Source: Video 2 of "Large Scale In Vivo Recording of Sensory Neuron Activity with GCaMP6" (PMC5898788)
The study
The authors express the calcium sensor GCaMP6s in sensory neurons of mice and image their cell bodies in the exposed L4 dorsal root ganglion (DRG) of the living, anaesthetised animal, while stimulating the hind paw or sciatic nerve.

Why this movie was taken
It is a sample recording of L4 DRG neurons while the paw on the same side is cooled, heated (thermal probe, resting at 32 °C) or pinched with blunt forceps. On-screen words such as "Hot" appear to name the stimulus. GCaMP6s brightens when calcium rises in a neuron. The caption assigns green to neurons responding to pinch, red to heating and blue to cooling; the two frames checked show only green signal, so how and when these colours appear is unsure. Labelling was by AAV9 injection or in one of two transgenic lines; which was used here is not stated. Confocal, 10× objective, open pinhole. Single panel; the clock runs from 00:00 to 01:42 (apparently min:s). Scale bar 50 µm.

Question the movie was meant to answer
Which neurons change their calcium signal during each kind of paw stimulus, and how do the sets of responding cells compare?

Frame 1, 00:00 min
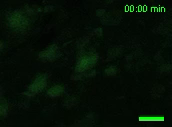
The neurons here appear to be at rest: about seven cell bodies in the L4 ganglion glow weakly with GCaMP6s, and no stimulus is named on screen. Each is the soma of a pseudounipolar sensory neuron whose single axon splits, one branch running to its target, such as the hind paw, and the other to the spinal cord. In the skin, heat, cold or pressure opens transduction channels in the nerve endings; from other work, TRPV1 and related channels serve heat, TRPM8 cold, and Piezo2 light touch, while the transducers for painful pinch are less settled. The resulting spikes travel past the ganglion and also invade the soma, where voltage-gated calcium channels open and calcium binds GCaMP6s. The soma therefore reports firing that began in the paw, smoothed over seconds because the sensor decays slowly.

Resting calcium is low, so the faint glow probably reflects how much sensor each cell holds as well as its calcium; unlit gaps may contain silent or unlabelled neurons. The visible somata span roughly 25–40 µm, small to medium, although the open pinhole blurs their edges. Cooling, heating and pinch will test whether each neuron answers one kind of stimulus or several.

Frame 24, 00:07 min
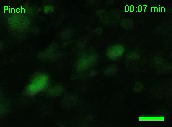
Pinching the paw recruits a subset of the ganglion's neurons, in stages. At about 4 s, just before "Pinch" is displayed, a small soma near the upper edge, one right of the central neuron and small ones farther right brighten. The soma right of the central neuron keeps climbing to 7 s, while the farther ones start to fade. At about 7 s, within one sampling step, the neuron at lower left jumps from baseline to nearly three times its resting signal, and the large soma at the upper left gains about half.

Conduction cannot explain this spread, since even slow C fibres should cover the few centimetres from paw to ganglion in roughly a tenth of a second. More likely, the early cells answered first contact or light force, and the late ones have higher thresholds or receptive fields squeezed later. The two cells that respond together at 7 s lie far apart, which points to a shared change at the paw.

The central neuron and the lower-left responder's close neighbour show no rise, so the response is cell-specific. Some responders were barely visible at rest, confirming that the dark gaps held quiet, labelled neurons.

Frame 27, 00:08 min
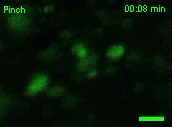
The pinch is still recruiting neurons while the earliest responders fall away. Two somata that were barely visible at 7 s now report calcium entry: one bordering the central neuron on its upper left, and a smaller one at its lower right. The small one jumps and then holds. The other rises in two steps within the second, its lower-right part brightening last, which suggests either another burst of spikes or a second, overlapping soma. A faint small soma between the central neuron and the large upper-left cell also doubles its signal.

The soma right of the central neuron climbs further, and the lower-left neuron holds its high signal, so both probably keep firing or have yet to clear their calcium. The upper-edge soma and the small ones farther right dim, as expected if they answered contact and then adapted, though their endings may simply have been unloaded.

The central neuron changes little despite active neighbours, which strengthens the case for cell-specific input. The lower-left responder's neighbour gains slightly; the other resting somata hold steady, so a focus shift is an unlikely cause, and the gain may be a weak response or light spilling from the bright cell beside it.

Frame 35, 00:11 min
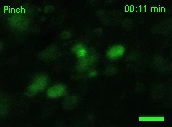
The pinch now recruits the soma touching the lower-left responder, while that responder starts to recover. The neighbour rises modestly at about 10 s and then jumps by 11 s, so its slight gain at 8 s may have been an early weak response. The jump probably reports a new burst of spikes, as the forceps shifted or squeezed harder, or as its threshold was finally crossed.

The lower-left soma fades gradually from about 9 s, a slower change than its abrupt rise. Its firing has probably slowed or stopped, while calcium pumps clear the cytosol and GCaMP6s releases calcium. In other work, injury lets adjacent DRG neurons fire together through gap junctions; a lag of about 4 s between these two fits separate inputs better.

Beside the central neuron, the compact lower-right part of the upper-left responder brightens further and stays high while the rest does not, favouring a second, overlapping soma. The soma right of the central neuron stays high, suggesting sustained firing.

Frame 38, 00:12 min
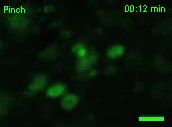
The pinch recruits a third soma in the lower-left group, touching the neuron that joined at about 10–11 s. It stays near its faint baseline until just before 12 s, then more than doubles throughout within about half a second. So sharp a rise suggests a burst of spikes opening its voltage-gated calcium channels, perhaps as the forceps squeezed harder or reached its receptive field.

The three touching somata have now responded in order along a row, which makes local spread worth considering. Still, this onset comes when its neighbour has already levelled off, and the lags are uneven (about 4 s, then 1 s), so direct electrical coupling seems less likely than separate inputs; slower signalling through satellite glia cannot be excluded.

The first lower-left responder keeps fading, and the soma right of the central neuron now dims too, so its firing has probably slowed. The central neuron gains modestly. Other resting somata hold steady, so a focus shift is unlikely; it may be responding weakly, or it may pick up light from active cells above, below and beside it.

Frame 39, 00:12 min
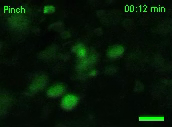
The pinch appears to deliver a fresh burst of input to several separate neurons at once. Within the same second, the third soma of the lower-left row climbs to become one of the brightest cells, and the small upper-edge soma, which answered at about 4 s and then dimmed, brightens about threefold. Smaller rises begin in the same step in the soma at the central neuron's lower right, a small one to its left and another at the right margin. The third soma's continued rise suggests more spikes adding calcium, although GCaMP6s itself takes a few hundred milliseconds to reach its peak.

The upper-edge neuron's second response shows that its earlier fade was not lasting desensitization. Its endings were probably unloaded, or adapted to a steady grip, until the forceps shifted or squeezed again. Because these somata are scattered across the field, a change at the paw explains their shared timing better than spread between neighbours.

The middle soma of the row dims while the third, touching it, climbs, which further weakens the case for direct coupling. The soma right of the central neuron also keeps fading slightly, so this new input does not reach every earlier responder. The central neuron holds the modest gain it has just made.

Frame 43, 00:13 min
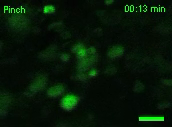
The pinch now drives a broader wave of input, recruiting several small, previously dim neurons within about a second. One just left of the central neuron and one at the right margin, which had begun to brighten at 12 s, climb further; a small round soma overlapping the central neuron's upper right and another at the upper margin follow. The other cells hold their positions, so tissue drift is an unlikely cause. The small soma at the central neuron's lower right also climbs again, while the upper-edge cell and the third soma of the lower-left row gain further.

Such scattered, near-simultaneous onsets fit a harder or shifted squeeze at the paw. Several of these cells measure only about 15–20 µm, a size typical of C-fibre or Aδ nociceptors in other work, so they may be high-threshold units, though size alone cannot identify them.

The middle soma of the row and the soma right of the central neuron keep dimming, so recruitment and recovery overlap. The central neuron's body gains nothing further; the new signal on its border probably belongs to separate cells.

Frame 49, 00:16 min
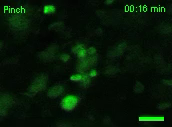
The pinch is still finding new neurons about 10 s after the display began, now in a cluster just below the central neuron. A small round soma there starts to brighten between 13 and 14 s. A narrower, elongated soma touching its left end then goes from a faint edge to a strong signal between about 14 and 15 s and holds. A third body at the cluster's lower right rises more than fourfold by 16 s; resting cells elsewhere stay level, so this is a response and not sharper focus. The elongated cell's step implies a sudden burst of spikes, and its plateau either continued firing or slow calcium clearance and sensor unbinding. These late onsets fit high thresholds, or receptive fields the forceps have only now loaded.

The soma right of the central neuron sinks almost to background. The signal at its upper right comes from a separate small cell, which doubles as the larger one fades. The middle soma of the lower-left row also keeps fading. The third soma and the upper-edge cell stay bright, so under the same pinch some neurons hold high calcium while others recover. The central neuron gains nothing from this input.

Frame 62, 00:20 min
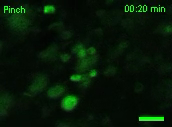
The pinch now re-excites one neuron and reaches another. The middle soma of the lower-left row, fading since about 12 s, brightens throughout at about 18 s and then holds, though it dips slightly by 20 s. This second response, like the upper-edge cell's earlier one, shows that its ending could still fire, so the forceps probably shifted or squeezed harder. The third soma, touching it, stays steadily bright with no matching jump, which again favours separate inputs. At about 19 s a small, nearly dark soma at the upper right margin also brightens and stays up, perhaps answering the same change with a later or weaker burst.

Meanwhile, two flattened somata lower on that margin and the one at the upper margin lose most of their signal over a few seconds, consistent with calcium clearance after their spikes; cells at resting glow hold level, so a focus shift is unlikely. The third soma, the upper-edge cell and the elongated soma below the central neuron remain high, suggesting sustained firing or slow clearance.

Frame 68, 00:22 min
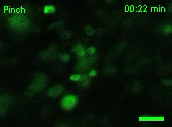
The pinch now reaches neurons of different sizes one after another, some for a second time. The large soma at the upper left, about 40 µm across though blurred, brightens just after the previous frame and stays up, its second step after the one at about 7 s. One of the flattened somata low on the right margin, which had faded, recovers its earlier level at about 21–22 s, also a second response. By 22 s a small soma above the central neuron, about 20 µm across and nearly invisible before, also lights up. These staggered onsets in separate cells fit a changing grip on the paw. The large cell could be an A-fibre neuron, but size alone cannot settle that.

The newest soma glows as a ring, probably because GCaMP6s is largely excluded from the nucleus. Its faint neighbours do not change, so this is its own calcium signal and not sharper focus.

The middle soma of the lower-left row fades again, suggesting a brief second burst. The third soma, touching it, has also begun to decline gradually, while the upper-edge cell and elongated soma remain high.

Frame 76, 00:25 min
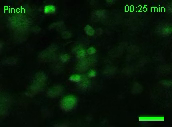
Recruitment by the pinch is slowing as recovery spreads, although the grip still seems to excite a few neurons. The small soma above the central neuron, which joined at 22 s, climbs over the next second or two and then levels off. Its plateau suggests continued firing or slow clearance. Beyond it, toward the upper margin, a faint blurred soma emerges at about 24 s and nearly doubles by 25 s, probably a weak or out-of-focus responder.

The third soma of the lower-left row continues the gradual decline that began near 20 s and has now lost about 40% of its response, while the middle soma sinks almost to rest and the large upper-left cell eases down. Firing in these neurons has probably slowed. The upper-edge cell and the elongated soma stay high.

Beside the central neuron, the upper part of the upper-left responder fades, leaving the compact lower-right part distinct, which strengthens the case for two overlapping neurons.

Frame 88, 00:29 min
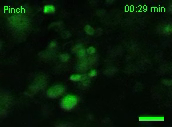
The pinch is again exciting neurons that had been recovering, so the slowing at 25 s was only a lull. The middle soma of the lower-left row starts a third response at about 27 s and builds over the next two seconds. This slower climb suggests repeated spikes adding calcium faster than the cell clears it. The third soma, touching it, keeps dimming until between 28 and 29 s, then nearly doubles throughout by 29 s, so its ending could still fire after more than ten seconds of high calcium.

At the same moment, a small soma about 15 µm across, roughly 120 µm away and up to the left of the central neuron, emerges from near background, and the upper part of the pair on the central neuron's upper-left border brightens again. That shared timing in scattered cells fits a harder or shifted squeeze at the paw, while the roughly 2 s lag between the touching cells again argues against direct coupling.

The first lower-left responder takes no part: it has levelled off close to its resting glow. The upper-edge and elongated somata remain high.

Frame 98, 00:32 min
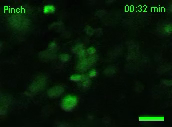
Recovery now dominates, although the pinch display continues. The middle soma of the lower-left row fades steadily over about 3 s, so its third burst was brief: firing has probably slowed or stopped, leaving calcium pumps and slow GCaMP6s unbinding to set the decline. The third soma, touching it, loses only a little signal, so either it fires longer or its calcium load takes longer to clear. The small soma above the central neuron also sinks, having lost about half its response some 10 s after it began, and the large upper-left cell dims further.

Against this trend, the central neuron brightens modestly at about 31 s and holds, and by 32 s the small soma farther right that answered at 4 s also gains a little. Other resting somata stay level, so a focus shift is unlikely. A weak, late response of the central neuron is plausible, although out-of-focus light from an active cell above or below it remains possible. The upper-edge and elongated somata stay high, suggesting that some endings still signal while others have fallen quiet.

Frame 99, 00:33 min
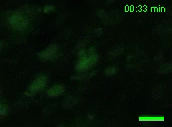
The ganglion appears back near rest, but the neurons almost certainly did not get there within this second. The third soma of the lower-left row, the elongated soma and the small round ones around the central neuron drop together to almost nothing, and the upper-edge cell to a faint glow, just as "Pinch" disappears. These cells had held high calcium or faded over seconds, and GCaMP6s itself unbinds calcium too slowly for such a collapse. The movie has most likely cut to another recording, so the running clock cannot time recovery here.

The first two lower-left somata, the large upper-left cell and the central neuron keep a clear glow, probably resting calcium and sensor content. The strongest pinch responders are among the dimmest at rest, so their earlier brightness reported activity. Resting levels also differ between the two recordings: the upper-edge cell glows about twice as strongly as before the pinch and the central neuron somewhat more. The central neuron's brightness here therefore cannot serve as the baseline for its modest gains during pinch, which remain possible weak responses.

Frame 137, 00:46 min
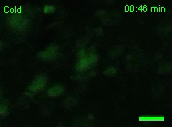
Cooling leaves most of these neurons at rest, but the small upper-edge cell appears to begin a modest response. "Cold" comes on at about 36 s. This soma's faint glow wavers without a trend through 42 s, climbs by 44 s to well above that level and holds to 46 s, while its bright neighbours show no matching rise, so a general focus shift is unlikely. A very faint soma about 30 µm below it also flickers slightly above its rest from about 37 s; that is at most a weak response.

The lag of several seconds fits skin cooling gradually to the upper-edge neuron's threshold; its spikes would then bring calcium into the soma. TRPM8 is a candidate transducer, but the movie cannot identify it, and pressure from the cooling probe could also excite an ending that already answered pinch. If cold is the cause, this cell is polymodal, answering both force and cooling.

The lower-left somata, the large upper-left cell and the central neuron keep a steady glow through about 9 s of the cold display, which supports reading it as resting signal. The other strong pinch responders stay dark, so the cold-responding set so far is much smaller than the pinch set.

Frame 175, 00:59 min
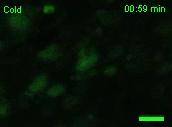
Cooling drives the small upper-edge neuron harder and then starts to lose its grip on it, although "Cold" is still displayed. Its signal climbs a further step between about 47 and 50 s, peaks near 52 to 54 s at almost three times its level before cooling, and by 59 s has lost about 40% of that rise. Calcium raised for some 15 s outlasts the decay of GCaMP6s after a brief burst, so this neuron has probably kept firing, at a falling rate. The slow second rise fits skin that keeps cooling, or cold reaching deeper endings. The decline suggests adaptation of the ending, or a probe already warming; the label cannot separate these. Steady probe pressure remains an alternative, and this cell's first pinch response also faded while the grip continued.

The central neuron, the lower-left somata and the large upper-left cell vary only within flicker, and the other strong pinch responders stay dark more than 20 s into the cold display. The very faint soma below the upper-edge cell still flickers just above rest. Within this field, cold therefore recruits a very small set, overlapping the pinch set in this one clear, apparently polymodal cell.

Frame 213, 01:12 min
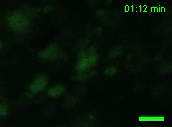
The small upper-edge neuron largely recovers while cooling is still on display, so its response is transient and does not simply last as long as the stimulus. It keeps fading from 59 s and has lost about two-thirds of its rise by 64 s, just before "Cold" disappears at about 65 s. The remainder drains slowly over the next four seconds, close to its level before cooling. Firing has probably tapered as the ending adapted to cold, with calcium clearance and slow GCaMP6s unbinding trailing behind, although a probe that began rewarming before the label changed would look the same. The abrupt last drop, between 69 and 70 s, is probably another cut between recordings, because other cells and the cluster round the central neuron change brightness in the same step.

Because the fade begins well before the label ends, its timing does not separate cold from pressure: an ending adapting to steady probe contact could fade in the same way.

No other soma clearly brightens in this interval; the lower-left somata, the large upper-left cell and the central neuron keep their resting glow. In this field, the cold set is therefore one clearly visible neuron, which also answered pinch.

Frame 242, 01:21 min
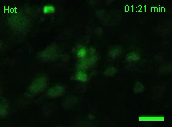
Heating recruits a group of neurons in sequence, as expected if warming skin crosses one threshold after another. A round soma just below the central neuron creeps up first, from about 73–74 s, and a compact soma on the central neuron's upper-left border follows by 75 s, at or just before the "Hot" label. The upper-edge neuron is later but fastest, leaving rest at about 76 s and bright by 78 s. The round and compact somata keep climbing to 81 s. A small soma farther right rises from about 79 s and more than doubles by 81 s, while another at lower right and the soma right of the central neuron, a strong pinch responder, roughly double.

The slow climbs suggest firing that builds with temperature. In other work, TRPV1, TRPM3 and TRPA1 detect noxious heat, but the movie cannot identify the channel. The upper-edge cell has now responded during pinch, cold and heat, strengthening the polymodal reading. The round soma began to answer pinch at 13–14 s. The elongated soma touching its left end, which held a long pinch plateau, stays almost dark, its slight gain probably light from the round one; these neighbours appear to differ in their tuning.

The central neuron's body, the large upper-left cell and the lower-left somata show no rise, so heat, too, selects particular cells.

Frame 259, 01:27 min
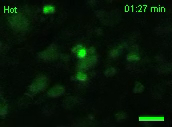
Continued heating drives one neuron harder and recruits more, as expected if skin temperature is still rising or heat is reaching deeper endings. The compact soma on the central neuron's upper-left border climbs steadily until about 84 s, then levels off as one of the brightest cells, though display saturation could hide further gain. Its touching upper-left neighbour starts to brighten clearly only at about 84 s and forms a partial ring by 86–87 s, so scattered light from the compact cell is unlikely to explain it. During pinch this upper part led and the compact part followed; heat reverses the order, strong support for two overlapping neurons with separate inputs.

A small soma near the lower margin, which gave no signal during pinch, emerges from near background from about 84 s, perhaps a higher-threshold heat unit. At about 87 s a small cell at the upper right of the soma right of the central neuron also brightens. The round soma below the central neuron still climbs a little, whereas the upper-edge cell holds steady, suggesting sustained firing. The central neuron's body shows at most a slight gain, which may be light from its bright neighbour, and the lower-left somata remain at rest.

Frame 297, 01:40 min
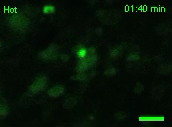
The heat response is now winding down, at a different rate in each neuron, although "Hot" is still displayed. The round soma below the central neuron fades steadily from 87 s and is near rest by about 96–98 s. The upper-left neighbour's ring, the small soma farther right and the weak lower-right one also dim over several seconds. The upper-edge cell loses roughly a quarter of its response, and the compact soma remains brightest, shrinking slightly by 98–100 s as it probably comes out of display saturation. One neuron runs against the trend: the small soma left of the central neuron, a pinch responder, climbs slowly to a peak near 96–98 s before it too starts to fade.

The neurons at resting glow hold steady, so bleaching or focus loss is unlikely. Firing has probably slowed as endings adapt, perhaps through calcium-dependent desensitization of channels such as TRPV1, or because the skin is already cooling; the label cannot separate these. The persistent cells may fire longer or have more calcium to clear, and the late one may have a deeper ending or a higher threshold.

The round soma clears most of its calcium within about 10 s, which gives an upper limit for passive recovery in that cell, though others may be slower.

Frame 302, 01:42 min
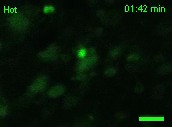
The heat response changes only slightly in this last interval. The compact soma on the central neuron's border and the upper-edge cell still hold raised calcium, and both continue their slow decline. Both have stayed high for some 20 s or more, well beyond the roughly 10 s in which the round soma below the central neuron recovered, so they have probably gone on firing at a falling rate, though slower calcium clearance in these cells could contribute. The movie ends with "Hot" still displayed, so their recovery after heating goes unseen.

Across the three stimuli, pinch recruited by far the most neurons, including all three somata of the lower-left row, which ignored heat and cold, and the elongated soma, which did not clearly answer either. Heat drew about ten, nearly all of them also pinch responders; one weak soma near the lower margin answered heat alone. Cold clearly drove only the upper-edge cell, which answered all three. This fits a mix of apparently polymodal and pinch-only neurons. Earlier GCaMP work found few mechano-heat neurons in normal mice (PMC5106201), but with one field and one trial of each stimulus, a silent cell may simply have had its receptive field missed.

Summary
Sensory endings in the paw turn force or temperature into spikes, which also invade each neuron's soma in the L4 ganglion. Calcium entering there brightens GCaMP6s, so the soma gives a slow readout of firing. At 0 s several somata show only resting glow. From about 4 s, pinch recruits neurons one by one: the upper-edge cell, the lower-left row and large upper-left cell (7–12 s) and many small somata near the central neuron (8–29 s). Some fade and fire again while others stay high, probably following changes in grip and differing thresholds or adaptation. At 33 s the signals collapse too fast for GCaMP6s, suggesting a cut between recordings; a second probable cut falls at about 70 s. Cooling (label about 36–65 s) clearly excites only the upper-edge cell, which rises from about 43 s, peaks at 52–54 s and loses two-thirds of its response before the label ends. Heating (label from about 75 s) drives that cell, a round soma below the central neuron and a compact soma on its upper-left border, with weaker responders. The round soma recovers by about 98 s; the other two decline slowly but remain raised at 102 s.

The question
The movie answers this partly. Pinch recruits the largest set, at least two dozen somata, including all three in the lower-left row, which do not answer heat or cold. Heat recruits about ten, nearly all of them also pinch responders (81–98 s); one weak soma near the lower margin answers heat alone. Cold adds signal clearly in one neuron, at the upper edge (52–54 s), which answers all three stimuli; a very faint soma below it is a doubtful second. The compact and round somata answer pinch and heat, whereas the elongated soma touching the round one clearly answers only pinch. The counts are uncertain: weak or overlapping cells blur together, each stimulus appears once, and contact pressure was not separated from temperature. The caption's colour coding was not evident in the frames, so these assignments rest on timing and labels.

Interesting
1. The upper-edge cell answers pinch, cold and heat. It may be a polymodal nociceptor, though probe pressure could contribute, and its cold response fades while "Cold" is still displayed. Neurons answering all three were rare in an earlier GCaMP study of normal mice (PMC5106201). Confidence is moderate. Repeated trials with a 32 °C contact control and a record of probe temperature, then TRPM8, TRPA1 or TRPV1 blockers and marker staining, would test it.

2. Touching somata behave independently. The lower-left row fires at uneven lags (about 4 s, 1 s, later 2 s), with the middle cell responding three times, and heat drives the round soma but not clearly the elongated one beside it. I favour separate receptive fields under a shifting grip, in line with work in which pinching different paw sites drives different neurons (PMC11058805), with moderate confidence; slow glial signalling remains possible. Force-controlled pinch, receptive-field mapping and a gap-junction blocker would separate these.

3. Several strong pinch responders are nearly dark at rest, while the brightly resting central neuron gains only modestly, at about 12–13 s and 31 s of pinch. Focus does not explain those gains, since other resting cells hold level, but a weak response and light from overlapping cells cannot be told apart. Cells may differ in sensor content or resting calcium. Confidence in the pattern is moderate, in its cause low. A calcium-insensitive reference marker, thinner optical sections and sciatic nerve stimulation would test it.

